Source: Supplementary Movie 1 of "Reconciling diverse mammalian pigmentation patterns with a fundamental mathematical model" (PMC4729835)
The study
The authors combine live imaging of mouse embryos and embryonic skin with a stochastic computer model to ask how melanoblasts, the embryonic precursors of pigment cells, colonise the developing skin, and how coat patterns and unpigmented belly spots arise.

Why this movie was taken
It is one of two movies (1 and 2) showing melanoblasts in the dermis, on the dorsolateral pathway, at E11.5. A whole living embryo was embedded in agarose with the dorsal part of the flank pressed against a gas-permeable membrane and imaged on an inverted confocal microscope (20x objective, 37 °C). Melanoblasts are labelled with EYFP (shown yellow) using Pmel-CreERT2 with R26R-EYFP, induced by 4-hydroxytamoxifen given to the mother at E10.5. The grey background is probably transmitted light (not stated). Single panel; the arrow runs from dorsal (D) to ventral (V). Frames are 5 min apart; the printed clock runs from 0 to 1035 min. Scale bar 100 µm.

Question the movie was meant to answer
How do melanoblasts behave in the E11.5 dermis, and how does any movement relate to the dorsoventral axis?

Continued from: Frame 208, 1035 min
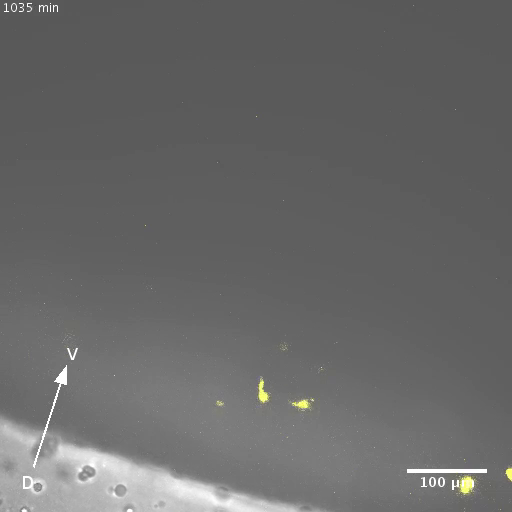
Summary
Melanoblasts crawl individually through the E11.5 dorsal flank in a stop-and-go cycle: a process extends, the body follows if it holds, and the rear draws in. Actin-driven protrusion, adhesion and actomyosin contraction probably power this, though none is labelled here; melanoblast protrusions in embryonic mouse skin are actin-rich and controlled by Rac1 and Cdc42 (PMC7687863). Runs reach about 1–2 µm/min, broken by pauses and turns.

From 0 to 155 min, cells in a dispersed band take different courses, many along the body axis. One runs about 40 µm dorsally at 175–220 min. Most then fade by 285 min, probably by leaving focus. Later cells travel dorsally, reverse (415–500 min), or try a ventral process that fails (580–600 min) or holds (after 725 min). One cell divides by 795 min; its presumed daughters separate, one turns back beside a still cell, and they come close again by 890 min. The movie ends with opposite dorsoventral runs.

The final visible cells lie closer to the dorsal margin than the first band, but focal change prevents reading this as dorsal migration of the population. The tissue also drifts, about 30 µm ventrally by 500 min and about 50 µm dorsally after 745 min.

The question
The movie answers partly. It clearly shows that dermal melanoblasts are motile, often change shape and direction, and can move ventrally, dorsally or along the body axis. Opposing moves by nearby cells (70–115, 330–415, 605–615 and 965–1035 min) and the reversal at 415–500 min argue against a strong, shared ventral pull. Corrected for drift of the dorsal margin, about half (49%) of the moving cells' 5-min steps are ventral, and their mean dorsoventral step is close to zero. This fits short-lived polarity, with proliferation (785–795 min) able to add cells as they disperse.

A weak ventral bias is not excluded: few cells are tracked, step-to-step identities are sometimes uncertain, and several cells are lost in depth or at the field edge. Drift-corrected 3D tracks from several embryos would be needed.

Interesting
First, the presumed daughters crawl within 20 min of division, yet one returns almost to its sister by 890 min. Birth may set only a brief direction. The division is fairly sure; the meaning rests on one pair. Nuclear and membrane reporters could show whether sister directions stay correlated.

Second, close encounters have mixed outcomes. A daughter turns back after coming within a few micrometres of a still cell (815–825 min), and a process withdraws after the near-touch at 960 min, but the apparent contact at 1000 min reverses neither cell. Contact repulsion may be inconsistent here. Confidence is low, since cells may overlap at different depths and unlabelled melanoblasts are invisible. High-resolution 3D imaging could compare turning after true contacts and matched non-contacts.

Third, two compact cells make no migratory run for more than seven hours: from about 485 to 935 min their spacing changes by only a few micrometres and they move only with the tissue, while others run nearby. They could be arrested, differently anchored, less responsive to Kit signalling, or unhealthy. The difference is clear; its cause is unknown. Longer tracking with cell-cycle, Kit-activity, viability and matrix reporters could distinguish these.

